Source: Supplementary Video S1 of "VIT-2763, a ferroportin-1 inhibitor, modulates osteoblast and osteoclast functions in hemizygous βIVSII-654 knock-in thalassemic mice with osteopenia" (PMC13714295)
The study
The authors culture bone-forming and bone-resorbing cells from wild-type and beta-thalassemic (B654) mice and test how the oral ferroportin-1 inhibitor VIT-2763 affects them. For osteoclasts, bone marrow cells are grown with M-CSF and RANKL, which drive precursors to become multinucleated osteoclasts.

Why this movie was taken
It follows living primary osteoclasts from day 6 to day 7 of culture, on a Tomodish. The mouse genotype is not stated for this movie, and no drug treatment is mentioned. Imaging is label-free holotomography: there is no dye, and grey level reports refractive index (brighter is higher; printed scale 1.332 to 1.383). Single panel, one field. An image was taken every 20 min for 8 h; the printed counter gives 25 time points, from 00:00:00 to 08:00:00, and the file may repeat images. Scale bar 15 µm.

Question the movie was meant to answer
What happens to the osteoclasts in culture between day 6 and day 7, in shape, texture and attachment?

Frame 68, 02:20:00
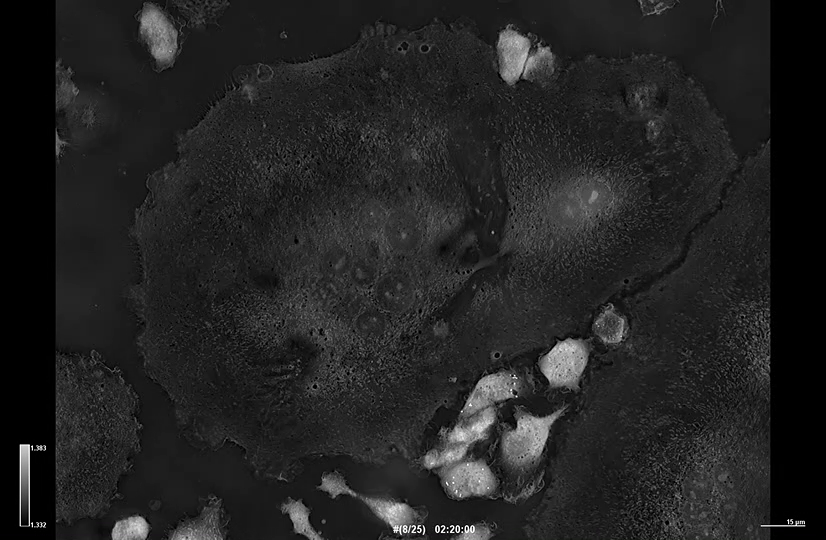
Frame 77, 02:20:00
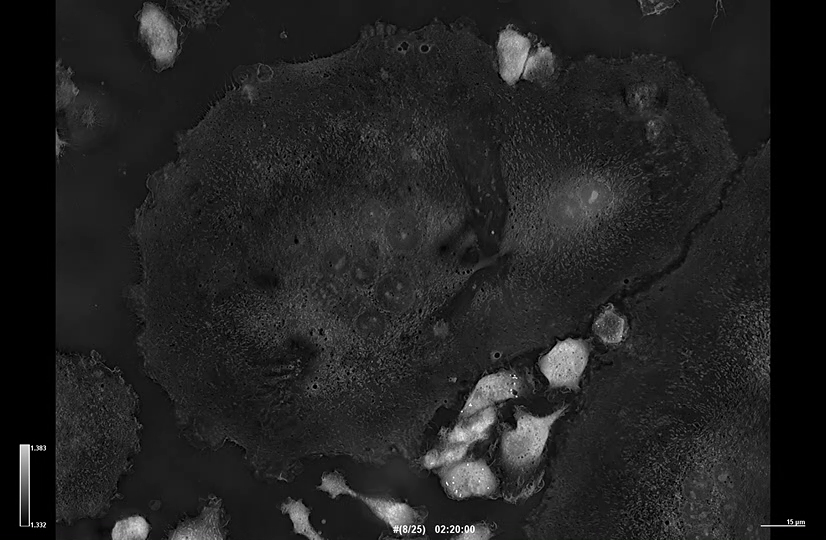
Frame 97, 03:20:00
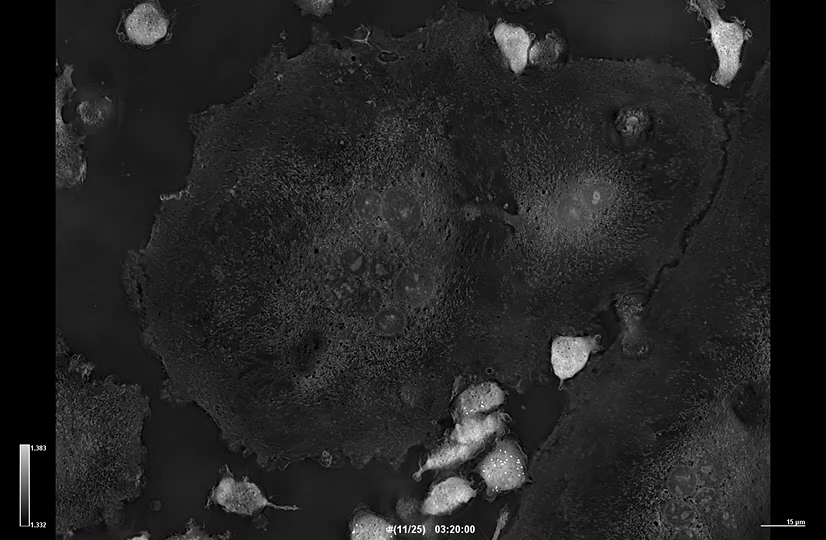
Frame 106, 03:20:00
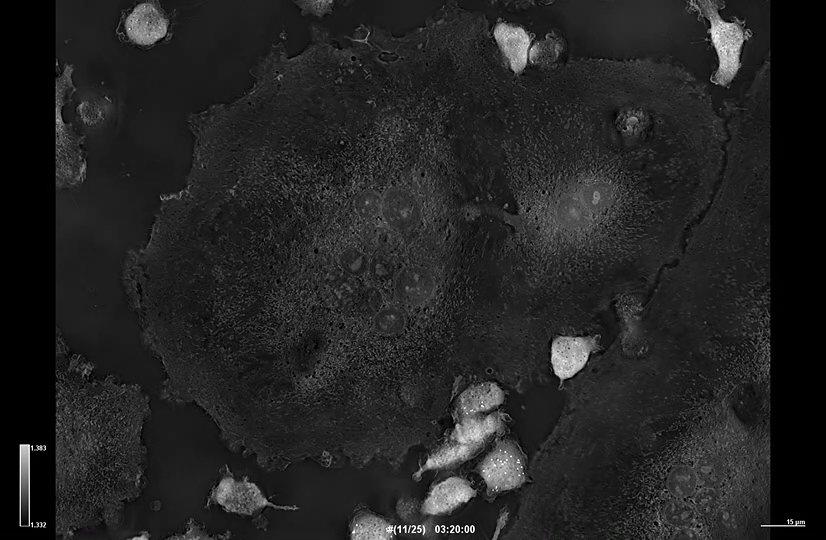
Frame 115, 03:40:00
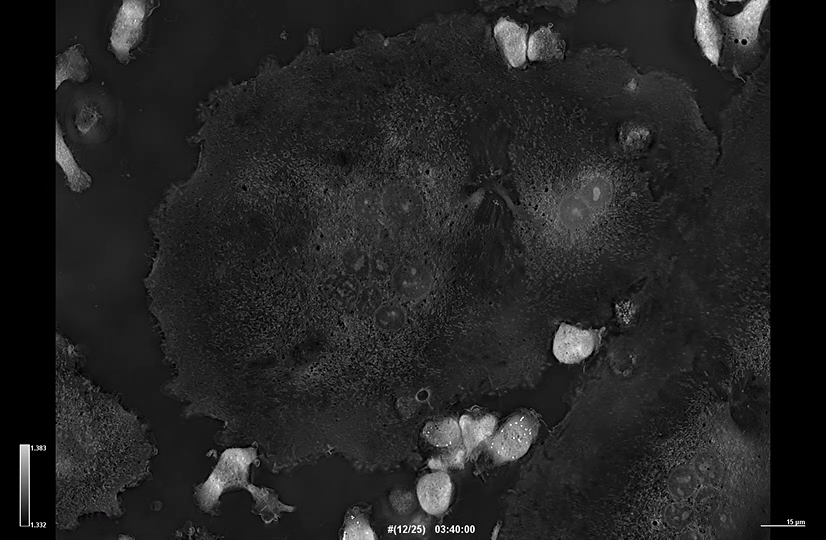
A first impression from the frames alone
A small round cell trapped at the closing border may be taken in, condensed and degraded by the giant cell. Seen: a round granular body plugs the lower end of the cleft at 02:20. It flattens to haze at 02:40, is a reticular smear at 03:20, a compact granular cluster at 03:40, a bright multi-lobed body from 04:40 to 06:00, and a dim vesicle group at the same site from 06:20 to about 07:40. The notes describe these stages separately as debris. Inference: they may be one continuous fate, with a small cell overrun as two giants merge, then killed and digested over about 4 h. The late loss of index could be phagosomal digestion, permeabilisation or a focus change. Osteoclasts and macrophages are known to engulf dead cells, but whether this cell was alive when overrun is unknown.

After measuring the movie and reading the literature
Possible dead-cell uptake by merging giant cells
In one event in one movie, a small round cell vanishes where two bone-resorbing giant cells close together, and about an hour later a dead-cell-like cluster appears there, forms bright globules and loses them within 20 minutes; this fits the known ability of osteoclasts to clear dead cells, but it is not shown that the cluster came from that cell or lay inside the giant cell.

Osteoclasts are relatives of macrophages and can clear dead cells. This movie may show one event of that kind. The tests that would prove it (height, identity, death and acidity) cannot be run here, and three checks went against the first reader's account.

First, it is not one body. At 03:20 two bodies joined by haze lie at the border. A faint patch inside the neighbour's edge had been visible beside the round cell in several frames since 00:20. It may be the lower body, a ring that travels away and fades by 05:00. The upper one becomes granules at 03:40 and large bright globules at 04:40. At 03:00 only haze links it to the vanished cell.

Second, the round cell's state is unclear. It dimmed from 91 to 63 in the 40 min before it vanished and carried a bleb, which suggests dying. Yet it had been as dim at 00:00 (51), and another small cell nearby was similarly dim at 01:40. Whether it was alive when overrun is unknown.

Third, the late loss does not repeat. Between 06:00 and 06:20 the upper body's thresholded area drops from 62 to 7 µm² and its bright pixels from 195 to 9. Nuclei and a second body keep their contrast, so overall focus held. But the sheet's own texture changed at that step, so a local shift in height is possible. The second body measured, a corpse-like object overrun at the upper right, showed no such loss: 1 of 2. It also dimmed to haze and recovered as the lamella passed, so haze alone does not mean flattening.

A vesicle ring follows, above background at 4 of 5 time points, and moves about 23 µm. It first nears the nuclei, then recedes. When the sheet retracts at 08:00 I see no cluster left behind, though specks of similar brightness are there, so this only weakly favours a body attached to or inside the cell.

The best reading is ordinary uptake of a small-cell corpse, about 50% likely; that it was the round cell of 02:20, about 35%; that a live cell was trapped and killed, 10-15%. Rivals are a body riding on top, an unrelated corpse, a height shift, and fusion.

The passages read in the paper use the movie only for osteoclast death between days 6 and 7. No main figure could be opened. Uptake of dying cells by osteoclasts is established (PMC12540120). What might be new is only the setting and the sudden loss, each seen once. The authors' 3D stack would settle inside against on top.

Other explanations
Probabilities overlap: these rivals concern different steps.
1. Body rides on top of the sheet, not internalised (about 25-30%). For: dark halo; the second body is overrun and persists for hours with little change. Against: later vesicles lie in the mitochondrial plane; not decisive without z.
2. The cluster is an unrelated corpse, or the pre-existing neighbour inclusion, and the 02:20 cell left (about 30%). For: 20-min sampling, broken chain at 03:00, patch seen since 00:20, other bright debris on the neighbour at 02:00. Against: no dim round cell reappears; haze at its exact site.
3. Height shift explains haze, brightening and late loss (about 25% for the late loss). For: the second body dims and recovers as the lamella passes (p99 126, 74, 123 at 00:00, 01:20, 02:40), and sheet texture changes at 06:20. Against: global focus held; a local shift is not excluded.
4. The small cell fused with the giant (about 10%). For: osteoclasts fuse through phagocytic-cup-like contacts (PMC6221100). Against: a corpse-like cluster follows, unless it is another object.
5. The osteoclast's own death bubbles (under 5%). For: the field is dying from 05:40. Against: the body appears 2 h earlier.

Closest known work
Nearest opened: PMC12540120, a review stating that osteoclasts perform efferocytosis, citing Harre 2012 'Moonlighting osteoclasts as undertakers of apoptotic cells', Boabaid 2001, Bronckers 2000 and Soskolne 1978 (all four seen only through the review, not opened). Same: osteoclasts take up dying cells. Left as new, if confirmed: the place (a seam between two merging osteoclasts) and a one-interval loss of dense contents, seen once.
PMC3349023 (opened): live imaging of M-CSF/RANKL mouse osteoclasts fusing and splitting, with compartments carrying apoptotic nuclei. Same culture and fusion between multinucleated cells; no overrun corpse in the passages read.
PMC6221100 (opened): fusion via phagocytic-cup-like structures; the outcome is fusion, not digestion.
PMC9986822 (opened): bead uptake by multinucleated cells including osteoclasts, not dead cells.
Search results only, not opened: PMC5261003, PMC9184625 (corpse maturation and digestion in macrophages).

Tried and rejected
Global focus loss at 06:20: rejected (nuclei and second body keep contrast). Steady decline before closure: rejected as proof of dying (51 at 00:00, 91 at 01:40, 63 at 02:20). Counting cells to show the cell did not leave: inconclusive. Integrated index as mass: rejected, because the second body's signal falls and recovers as the lamella passes. Steady transport toward nuclei: 34.7 to 24.0 µm, then back to 30.2. Residue test at 08:00: by eye no cluster, but p99 97 does not separate specks from vesicles. First spot script gave no output, rewritten. Centres and nuclei were marked by hand.

